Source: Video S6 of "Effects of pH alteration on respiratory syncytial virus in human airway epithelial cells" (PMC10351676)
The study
The authors apply Optate, a glycine-based alkaline buffer meant for inhalation (120 mM, target pH 9.8), to primary airway epithelial cells from healthy, nonsmoking human donors, grown submerged or at air-liquid interface, and test its effect on infection by GFP-labelled respiratory syncytial virus.

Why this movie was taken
It is one of a series on ciliary motion, filmed before Optate and at 30 min, 1, 2, 3, 4, 6 and 8 h with it; this is the 4 h clip. It is a single-panel view that looks like transmitted light, with no fluorescent marker evident. The paper does not describe how it was filmed; the cells are presumably an air-liquid interface culture, but this is not stated, nor are the Optate dose or whether virus is present. No clock, scale bar or labels are visible in the two frames seen; frame interval and magnification are not given. The dark diagonal band is not identified.

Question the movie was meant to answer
Is there ciliary motion in the culture at 4 h with Optate, and what does it look like?

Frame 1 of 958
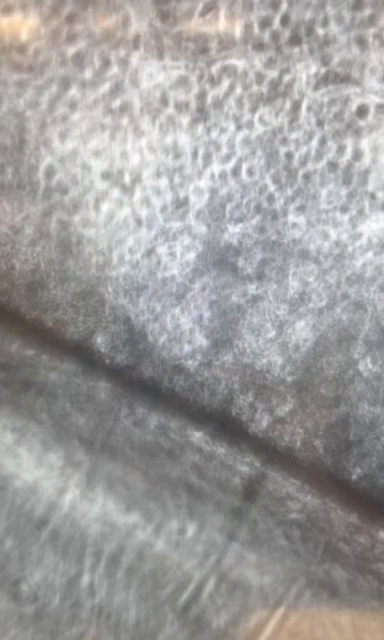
The airway epithelium is presumably a differentiated sheet in which multiciliated cells work alongside mucus-secreting cells above a layer of basal cells. In such epithelia, each multiciliated cell carries some two hundred motile cilia. Dynein motors burn ATP to slide the microtubule doublets past one another, bending each cilium several to more than ten times a second, and coordinated beating sweeps mucus along. Beating depends on pH: in other work on human airway cells, moderate intracellular alkalinization sped up the cilia, while acidification slowed them. The experiment therefore asks whether cilia still move after 4 h with Optate, whose glycine buffers at alkaline pH and which must not cost the airway its clearance if inhaled.

At this moment the cells still form a crowded, largely continuous layer: many small rounded profiles with bright, refractile borders sit shoulder to shoulder, with no obvious widespread detachment. These are probably cell outlines or domed apices, though some rounding from stress cannot be excluded. Nearer the unidentified dark band, the outlines give way to a finer granular texture, perhaps apical surface, cilia or mucus at another focal depth. Individual cilia are not resolved, so beating can be judged only from rapid, local flicker in later frames.

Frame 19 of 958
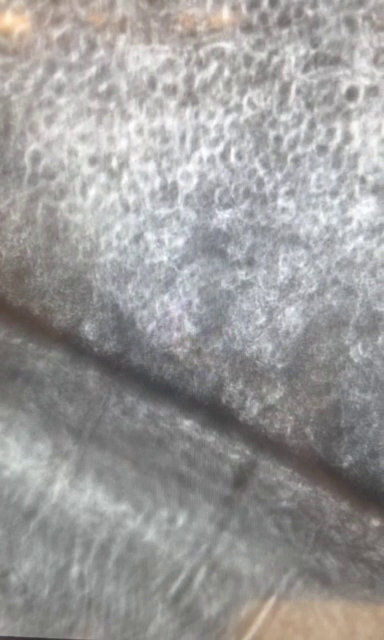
The epithelium holds its arrangement over this short interval: the same rounded cells keep the same neighbours, including the one conspicuously dark round profile and the bright-rimmed cells below it. None visibly swells, blebs or leaves the layer. The sheet, the dark band and the surroundings all move together, mostly at the start, so this is displacement of the view or culture rather than cell migration or mucus being carried across the surface.

Ciliary beating is still undecided. In the granular region toward the band, fine brightness differences come and go, but they do not stand out from image noise and slight changes in sharpness. This is not evidence that the cilia have stopped: a beating tuft returns to nearly the same position each cycle, so it can leave the cell pattern unchanged, and blur or sparse sampling could hide it. What the interval does support is short-term structural stability of the layer, not preserved ciliary function.

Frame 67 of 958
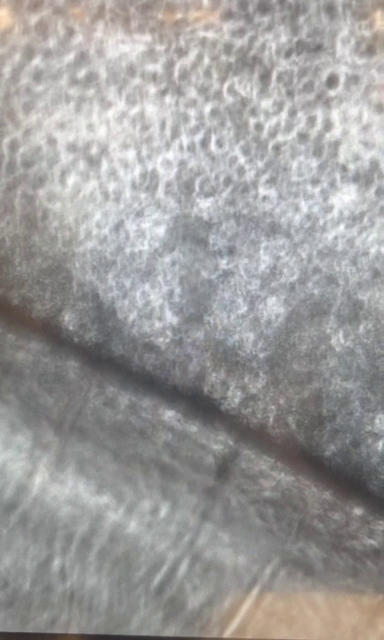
The epithelium stays intact and its cells do not rearrange: the dark round profile, the bright-rimmed cell and the short chains of outlines between them keep their spacing as the whole sheet drifts together with the dark band. A shared shift like this points to movement of the culture or camera, since crawling cells would exchange neighbours.

Something thin may nevertheless be moving over the cells. Against the fixed outlines far from the band, faint dark and light streaks creep sideways by roughly one cell spacing, while the cells beneath keep their places. A film or strand of mucus sliding on the surface liquid would look like this, but the contrast is low and the rest of the picture is shaking, so this is only a hint.

Beating remains unresolved. Faint speckle comes and goes in the granular region near the band, where cilia might lie, but it is brief, moves from place to place and carries colour fringes, so it is more likely a recording artefact than tufts striking. Active cilia should flicker repeatedly at the same cell apices. The layer's short-term cohesion after 4 h with Optate cannot settle that.

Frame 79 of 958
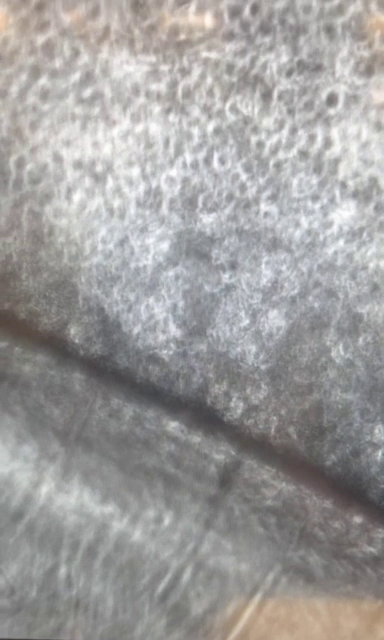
The epithelium keeps its cell arrangement: the dark round profile, the bright-rimmed cell and the chains of outlines between them hold still at first, then shift together toward the dark band. Cells far from the band shift somewhat more than those beside it, so the earlier picture of a purely uniform displacement is too simple here. The gradient is smooth and continues across the band, with no gap opening and no cell changing neighbours. That suggests a tilted or rescaled view rather than contraction of the sheet, though slight flexing of the culture's support is possible.

No cell apex flickers repeatedly while the sheet is briefly still, which would have been the best chance to see a beating tuft. This slightly weakens the case for vigorous beating at this focus, but blur and compression could erase such fine motion and the frame rate is unknown. Ciliary activity at 4 h with Optate remains undetermined.

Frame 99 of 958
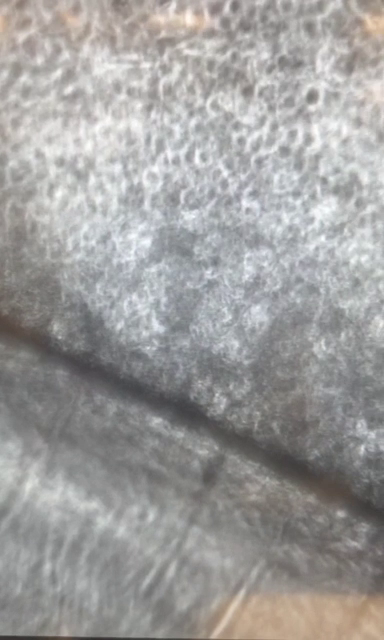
The epithelium still behaves as one cohesive sheet. The dark round profile, the bright-rimmed cell and the curved chains of outlines between them barely shift sideways at first, then slide together in one steady direction over the second half of the interval, along with the band and the structures beyond it. A common slide of cells and surroundings is displacement of the culture or camera, not crawling or mucus transport.

Cells far from the band also dip slightly toward it and then move back. Epithelial contraction would be expected to build as actomyosin tightens and to draw the sheet together, so this quick reversal further weakens that explanation and favours a moving or rescaled view.

No apex brightens and darkens repeatedly in place during the quieter first half. Slow, whole-field motion like this is not the signature of ciliary beating, and fine strokes could still be lost between sampled frames, so ciliary function at 4 h with Optate remains undecided.

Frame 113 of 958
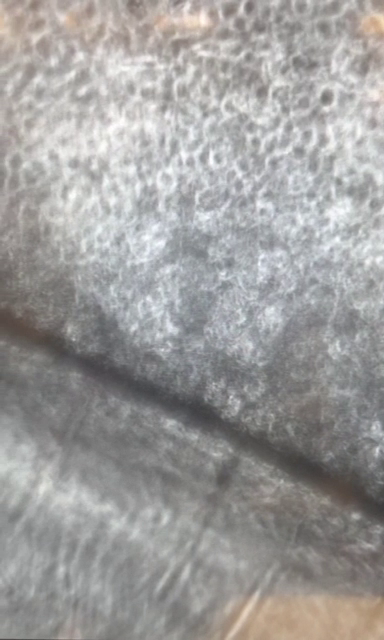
The epithelium is still being carried as an intact sheet. After a very slight backward step, the dark round profile, the bright-rimmed cells and the chains between them move steadily sideways together with the band and the structures beyond it, by nearly the same amount, and no cell changes neighbours. Broad bright areas stay roughly where they were while cells pass through them, so this light belongs to the way the clip was filmed rather than to a cell state.

Several outlines, including an oval ring within the chains, look more complete by the end. Because outlines sharpen in several places at once without cells enlarging or separating, this is more likely a change in focus or video quality than cells rounding up under alkaline stress.

Even with clearer borders, no apex flickers repeatedly in place. The interval is too short for slowly sliding mucus to be judged. Ciliary beating at 4 h with Optate remains undetermined.

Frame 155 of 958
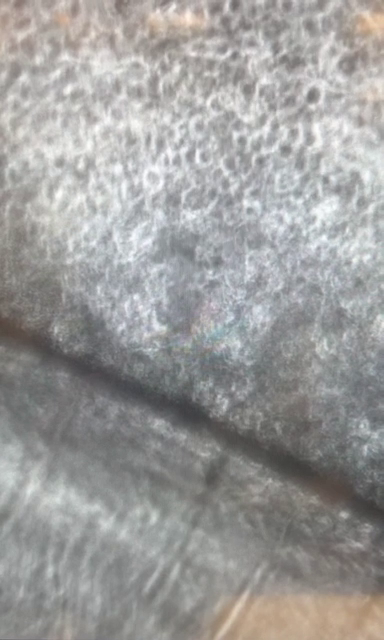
The epithelium remains a cohesive layer while thin material appears to slide over it. The dark round profile, the bright-rimmed cell and the chains between them shift sideways together, fastest early and then more slowly, and the band moves with them, so that motion is not the cells' own. Against the now familiar outlines, though, faint dark streaks advance by about one cell spacing over rounded cells that stay put, and a pale, outlined patch takes shape at the edge of the granular zone. Mucus strands riding on the surface liquid would do this. Cilia are the usual driver, but fluid currents could also carry them.

Colour-fringed streaks now persist over the granular apical region beside the band. They keep roughly their place in the view while the cells slide beneath them, and fine parallel lines cross several cells. Cilia are anchored to their cells and would travel with them, so this is probably an interference pattern from recording, which strengthens the earlier artefact reading.

A brief flicker in the granular zone may be rhythmic, but too few cycles pass while the view is moving to call it beating.

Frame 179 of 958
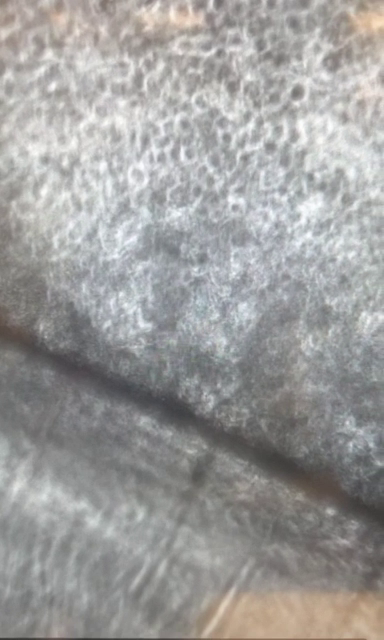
The epithelium again shows no cell movement of its own. The dark round profile, the bright-rimmed cell and the chains of outlines between them slide sideways together, with the band and the structures beyond it shifting by nearly the same amount. The slide is slow at first and slightly quicker toward the end, and neighbours, spacing and cell shape are kept. The smooth gradient seen earlier is barely detectable here, so the view is mainly being shifted, with little tilt.

The faint dark streaks over the rounded cells keep creeping in the same sideways direction relative to the outlines beneath, though by only a fraction of a cell in so short an interval. This keeps sliding surface mucus as a likely reading without proving that cilia drive it.

The colour-fringed streaks over the granular apical region change hue and form, then almost vanish by the end, while the cells beneath keep their texture. Cilia that stopped beating would not lose coloured fringes in this way, so the fading adds to the case for a recording pattern and should not be read as ciliary arrest. Beating at 4 h with Optate remains undetermined.

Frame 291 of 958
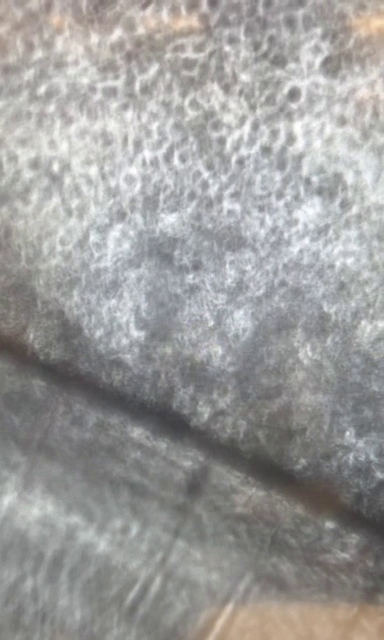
The epithelium holds its arrangement while faint material continues to pass over it. The cells slide sideways and away from the band in the first half, pause, then come back only about halfway sideways and end slightly nearer the band than they began. The band follows more weakly on the outward stroke and then moves more than the cells, so its spacing from them widens throughout, by roughly 2-3% at the end. Neighbours and cell shapes are kept. A smooth enlargement like this fits tilt or a changing camera distance better than contraction, which would draw cells together.

Relative to these fixed outlines, dark streaks slide sideways across the rounded cells by about one and a half cell spacings, in the same direction as before. Their steadiness through the rocking is important: a reflection fixed to the camera would have rocked back and forth over the cells. Mucus carried along the surface is the likeliest explanation, with cilia or fluid currents as possible drivers.

The coloured speckle returns over the granular apical region, then fades while the sheet keeps moving, so it still looks like a recording pattern. No rhythmic apical flicker stands out, so beating stays undetermined.

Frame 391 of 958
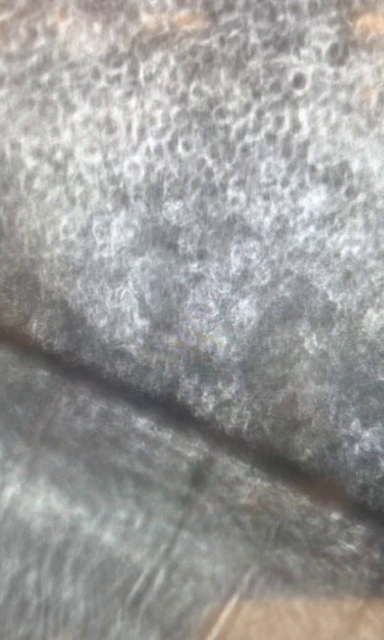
The epithelium is again carried passively as an intact sheet, beneath surface material that moves on its own. The cells shift away from the band side, partly return, pause, then move farther the same way late in the interval. The band and the structures beyond it follow with nearly the same timing and distance, and the cells keep their neighbours, which points to movement of the view.

Against the fixed outlines, streaks continue sideways over the rounded cells, and an irregular dark strand spreads in from the edge of the field farthest from the band and advances over the outermost cells. No cell parts or moves with it. This fits a sheet or strand of mucus lying above the epithelium, though debris in the overlying liquid could look similar.

At the end the dark round profile looks elongated and brighter-rimmed, but surrounding outlines are smeared in the same direction as some rings sharpen. This is more likely motion blur than cells reshaping under alkaline stress. Coloured speckle returns near the band, roughly fixed in the view, so it cannot count as beating, and no rhythmic flicker stands out.

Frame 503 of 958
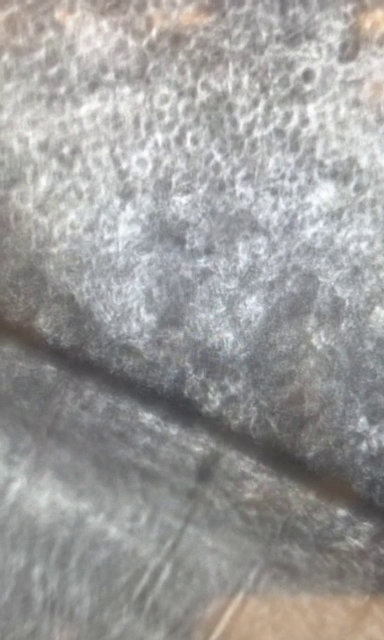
The epithelium stays a cohesive, passively carried sheet, while the dark material over its outermost rounded cells keeps advancing. The cells themselves mostly jitter around one place, then make their clearest move at the end, sideways and away from the band side; structures beyond the band shift by a similar amount. Relative to the cells, the irregular strand moves farther in from the distant edge and gathers into darker clumps, and the outlines beneath it stay in place. A mucus strand being dragged over the surface would behave this way. The movement shows transport of overlying material but not, by itself, that cilia supply the force.

The dark profile is compact and round again, which supports the earlier reading that its elongation was blur, not a cell reshaping under alkaline stress. Pale rings nearby gain clearer borders while keeping their neighbours, so they need not be cells rounding up either.

Coloured speckle beside the band fades, returns weakly and fades again, while the granular texture beneath persists. No apex shows a clear rhythm in this interval, so beating itself remains undetermined.

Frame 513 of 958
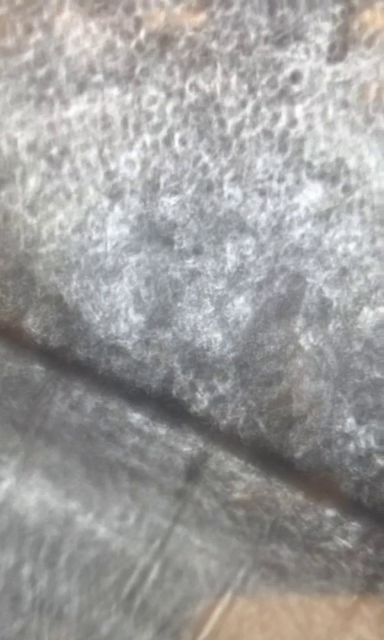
The epithelium is again carried as an intact sheet, without visible movement of its own. The dark round profile and the bright-rimmed cell first rise slightly away from the band, then slide steadily sideways while dipping back toward it. The structures beyond the band follow the same path by about the same amount, so the culture or camera is moving, with little flexing of the tissue.

These frames lie closer together than in most earlier intervals, making them a somewhat better test for beating. Neighbouring tufts rarely strike in perfect step, so even coarse sampling should catch different apices at different phases. Instead, the bright granular patches toward the band keep their form and travel with nearby cells; only faint coloured speckle fades. This mildly weakens the case for vigorous beating at this focus, but blur could hide individual strokes, so ciliary activity at 4 h with Optate remains undetermined.

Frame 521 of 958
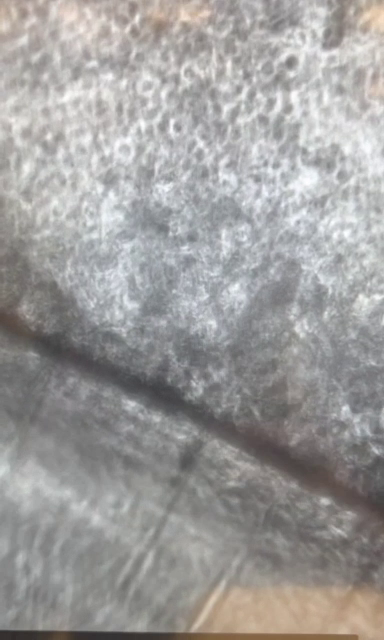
The epithelium is again carried as a whole, and the new evidence suggests that neither the cells nor the culture cause much of this motion. The dark round profile and the bright-rimmed cell first slip sideways, then turn and move mainly away from the band, with neighbours kept. The structures beyond the band follow the same path, though slightly less far by the end. A straight dark border with a rounded corner also comes into view beside them and advances with the slide. It is probably the edge of a display being filmed by a hand-held camera, which would also explain the coloured interference patterns. The earlier suggestion of flexing tissue therefore now looks doubtful.

Within the moving sheet, bright granular patches keep their form and no apex flickers clearly. If a display was refilmed, its refresh and the second camera could blur or alias ciliary strokes, so this weakens what an absence of flicker says. Over these few frames, beating at 4 h with Optate remains undetermined.

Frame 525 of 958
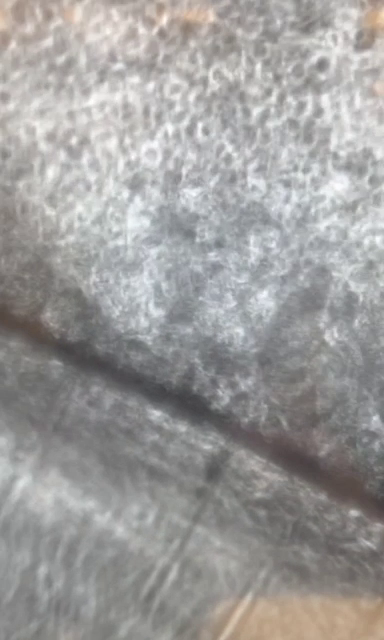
The epithelium stays an intact sheet, carried without movement of its own. The dark round profile and the bright-rimmed cell slide sideways, fastest in the middle of the interval, then nearly stop with a slight dip toward the band, and structures beyond the band follow closely. Cells and these structures also end roughly 2% farther apart, without gaps or neighbour exchange. A sheet spreading this way in so few frames is implausible, so a hand-held camera moving closer is likelier.

During the slide, the granular region acquires fine streaks along the direction of travel, as though cilia were sweeping together. Cell borders smear the same way, and the streaks weaken as the slide ends, so this is motion blur rather than coordinated beating.

In the nearly still final pair of frames, no apex shows a distinct stroke. One pair at an unknown frame rate is too little to call the cilia quiet, so beating at 4 h with Optate remains undetermined.

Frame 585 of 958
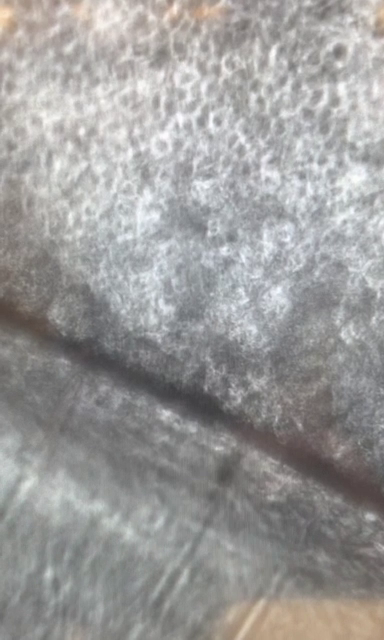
The epithelium remains one passively carried sheet, but one small group of cells in it now shows a faint rhythm that is probably ciliary beating. The cluster lies in the granular zone, on the band side of its brightest patch. Its apical texture brightens and darkens about once every nine or ten frames, in place with its own cells, more strongly than elsewhere in the sheet and without the colour fringes of the recording pattern. Only a few cycles fit in this interval, so the reading is tentative.

The sheet as a whole dips toward the band at first, then drifts away from it and sideways, slowing toward the end. Structures beyond the band move less, so they end about 2-3% farther from the cells with no gap or neighbour exchange, which fits a hand-held camera better than tissue spreading.

Over the rounded cells farthest from the band, the dark strand gathers into a compact clump while outlines around it stay put. A small group of pale-rimmed compartments among the granular patches, by contrast, drifts with its neighbours and is probably part of the cells. Mucus above and cells below can thus be told apart by what moves.

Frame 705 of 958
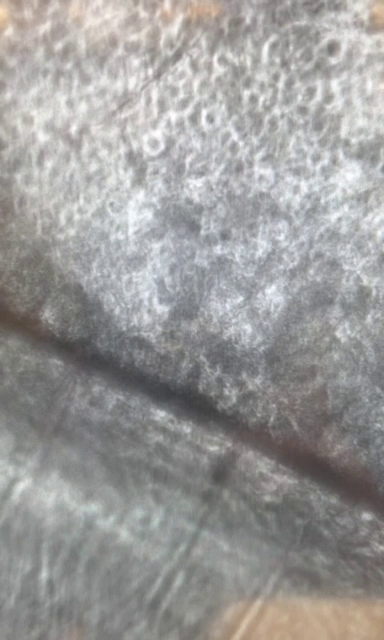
A dark strand, probably mucus, is drawn out and slides over an epithelium that stays still beneath it. Around frames 597-617 the clump over the rounded cells lengthens into a thin line that soon spans several cells, and a bright granular patch nearer the band briefly dims and recovers. The line then moves sideways at about one cell spacing every 85 frames. The pale ring, the dark-centred rings and their neighbours keep their positions and sharpness, which a fold, a scratch in the support or a general focus change would not explain. Overlying material is moving relative to the cells, so something is pushing it: cilia are the natural candidate, though currents in the surface liquid could contribute.

The small cluster in the granular zone supports cilia. Its apices flicker faintly but repeatedly, about once every eight to ten frames, anchored to their cells while the view drifts. The structures beyond the band show no such rhythm. At an ordinary 30 frames per second this would be about 3-4 Hz, but the true frame rate is unknown and refilming could disguise a faster beat. Beating at 4 h with Optate is therefore probable here, in a small part of the field.

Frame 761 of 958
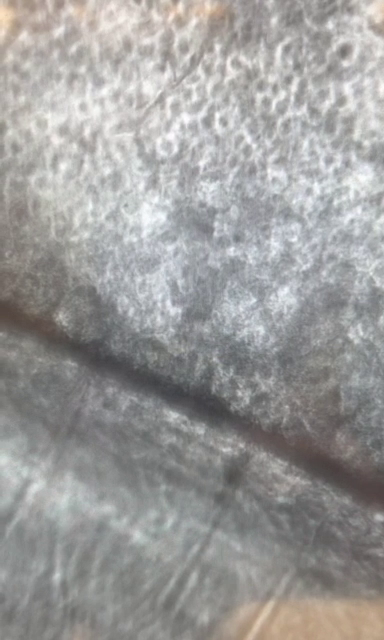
The mucus-like strand keeps sliding over the resting epithelium. The cells dip slightly toward the band, almost hold still, then shift sideways with the whole view toward the end, and the dark spot beyond the band travels nearly as far. Relative to the cells, however, the dark line continues sideways in the same direction, and its near end comes up beside the pale ring, where a dark curved edge and fine light threads now border the cell.

The pale ring becomes less crisp as this material reaches it, while dark-centred rings a few cells away stay as sharp as before. A change confined to cells along the strand's path is better explained by mucus passing over them than by focus moving through the sheet or cells flattening.

The rhythmic flicker in the granular cluster does not stand out during this shorter interval. Few cycles are available, so this is not evidence that the beat has stopped. The strand's continued progress shows transport of surface material, but its driver is inferred rather than seen.

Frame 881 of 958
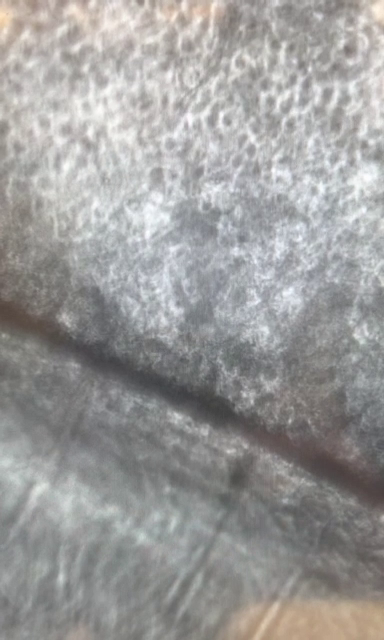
The airway surface shows its clearest signs of activity in this interval. The small cluster in the granular zone flickers rhythmically, about once every nine to ten frames, at the same cells through many cycles. The flicker is the strongest of its kind in the sheet, is absent from the structures beyond the band, and is equally present in all colour channels, unlike the interference speckle. It is probably a group of ciliated cells beating, although individual cilia are still not resolved.

The dark strand meanwhile slides on sideways over rounded cells that hold their places, covering one to two cell spacings. As it passes, a ring beside the line is masked and the pale ring near the strand's end loses its border, while a neighbouring dark-centred ring and most other outlines stay sharp. Such local masking fits mucus crossing the cells; a focus shift would blur neighbours together. The dark round profile turns slightly paler but keeps its dense core.

Beating cilia and moving mucus together suggest working clearance at 4 h with Optate. Whether this cluster moves that strand is a guess, because they lie several cells apart and fluid currents are not excluded.

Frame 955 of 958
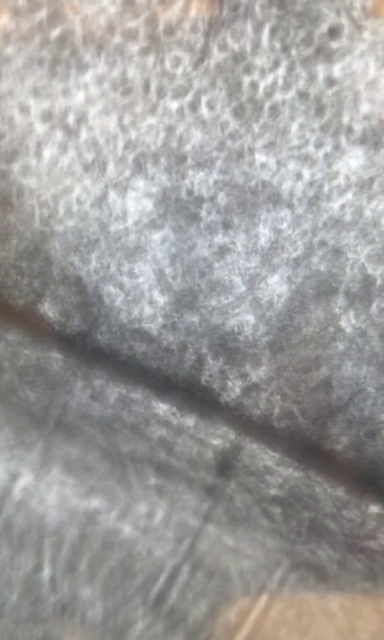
The epithelium ends this stretch as a cohesive sheet, with material still shifting over it. The cells barely move for most of the interval, then the whole view slides sideways and away from the band near the end; the dark spot beyond the band follows, slightly less far, again fitting camera movement.

Relative to the cells, the remaining length of the dark line creeps sideways by a fraction of a cell spacing or more along its length. One ring it had masked reappears as the strand moves off it, which is what passing mucus should do. The pale ring nearer the band, a different cell, stays obscured. The dark round profile keeps its core. A fine curved strand also appears in the granular zone and shifts with its neighbours at the end; it is probably another mucus thread, perhaps only now dense enough to see.

The flicker of the granular cluster is weaker and barely stands out here. Fewer cycles are available than in the preceding stretch, so a slower or smaller beat cannot be told from a poorer view. The evidence for beating rests on the earlier, longer run.

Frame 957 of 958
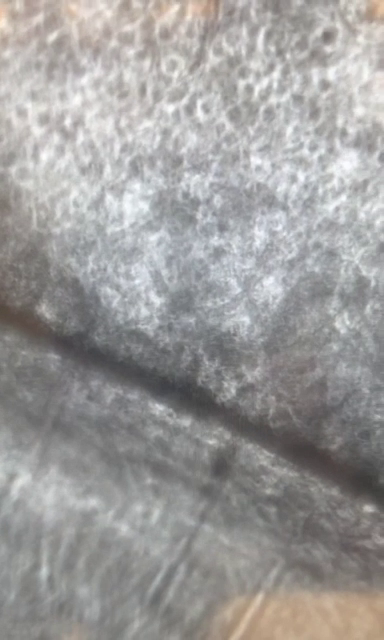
The epithelium does not change in its own right over these last two frame steps. The view goes on sliding sideways as before, but its movement away from the band turns back: the rounded cells come a little nearer the band. The dark spot beyond the band shares the sideways shift but hardly the dip. Cells nearer the band also dip less, with no neighbour exchange, so a slight change of view or tilt again explains this better than sudden contraction.

The granular patches and fine curved strand keep their form as they shift. Two frame steps cover only a small part of the cycle seen earlier in the granular cluster, and the view is moving fast, so this says little about beating either way. The strand's slow slide over the cells would also be too small to see in so short a time. The case for beating and transport at 4 h with Optate rests on the longer, steadier stretches before this.

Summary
In differentiated airway epithelium, multiciliated cells use dynein-driven cilia to sweep mucus from secretory cells along the surface. Other work on human bronchial cells links a rise in intracellular pH to faster beating (PMC11354224), so alkaline Optate could alter this function. Here, after 4 h with Optate, the cells stayed a cohesive sheet throughout. No clock is shown, so times are frame numbers. From frame 1 to 957, recognisable cells kept their neighbours, with no visible detachment, blebbing or migration. Large shifts of the whole view came from refilming: a display edge with a rounded corner is visible near 521. Once those shifts are discounted, two kinds of activity remain. Thin dark material slid sideways over stationary cells, faintly early on and clearly from about 600, when a strand was drawn out over the rounded cells and moved about one cell spacing every 85 frames. It masked some cell outlines as it crossed them, and one reappeared afterwards, while neighbours stayed sharp, so this is not cell rounding or a general focus change. In addition, one small cluster in the granular zone flickered rhythmically, most clearly at 585-705 and 761-881.

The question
Ciliary motion is probably present at 4 h with Optate, but only faintly and in a small part of the field. The flicker stays with the same cells, repeats about once every nine to ten frames, lacks the colour fringes of the interference pattern, and is absent beyond the band. At 30 frames per second it would be about 3 Hz, but the frame rate is unknown and refilming could disguise a faster beat. No individual cilium was resolved. The sliding strand shows transport of surface material, consistent with ciliary clearance, though currents in the liquid could also move it. The pre-Optate clip, examined in the same way, shows rhythmic flicker more plainly and over more of its field, with cycles of about ten to twelve frames. Its field and focus differ, so a loss of beating, or any effect of Optate, cannot be inferred.

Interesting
1. The rhythmic flicker is concentrated in one cluster while most of the sheet is quiet. Ciliated cells may be patchy, or cilia elsewhere may lie out of focus or under mucus. Confidence in a cell-anchored rhythm is fairly high; that it is ciliary is probable. Direct high-speed filming, then acetylated-tubulin staining of the same field, would test it.

2. The strand lengthened abruptly around 597-617, as a granular patch nearer the band briefly dimmed, then slid steadily. Mucus tethered at one point and pulled by cilia might stretch and release like this, but that is a guess. The sliding over fixed cells is well supported; its driver is not. Lectin or MUC5AC labelling, and surface beads tracked with cilia beating and with cilia arrested, would separate ciliary transport from currents.

3. One dark round profile kept its place and its dense core throughout, becoming only slightly paler late in the clip. It could be a mucus-filled goblet cell, a cell being extruded, or trapped debris. Its persistence is clear, but its identity is a guess. Staining for MUC5AC, cleaved caspase-3 and DNA, with matched untreated cultures, would separate these.

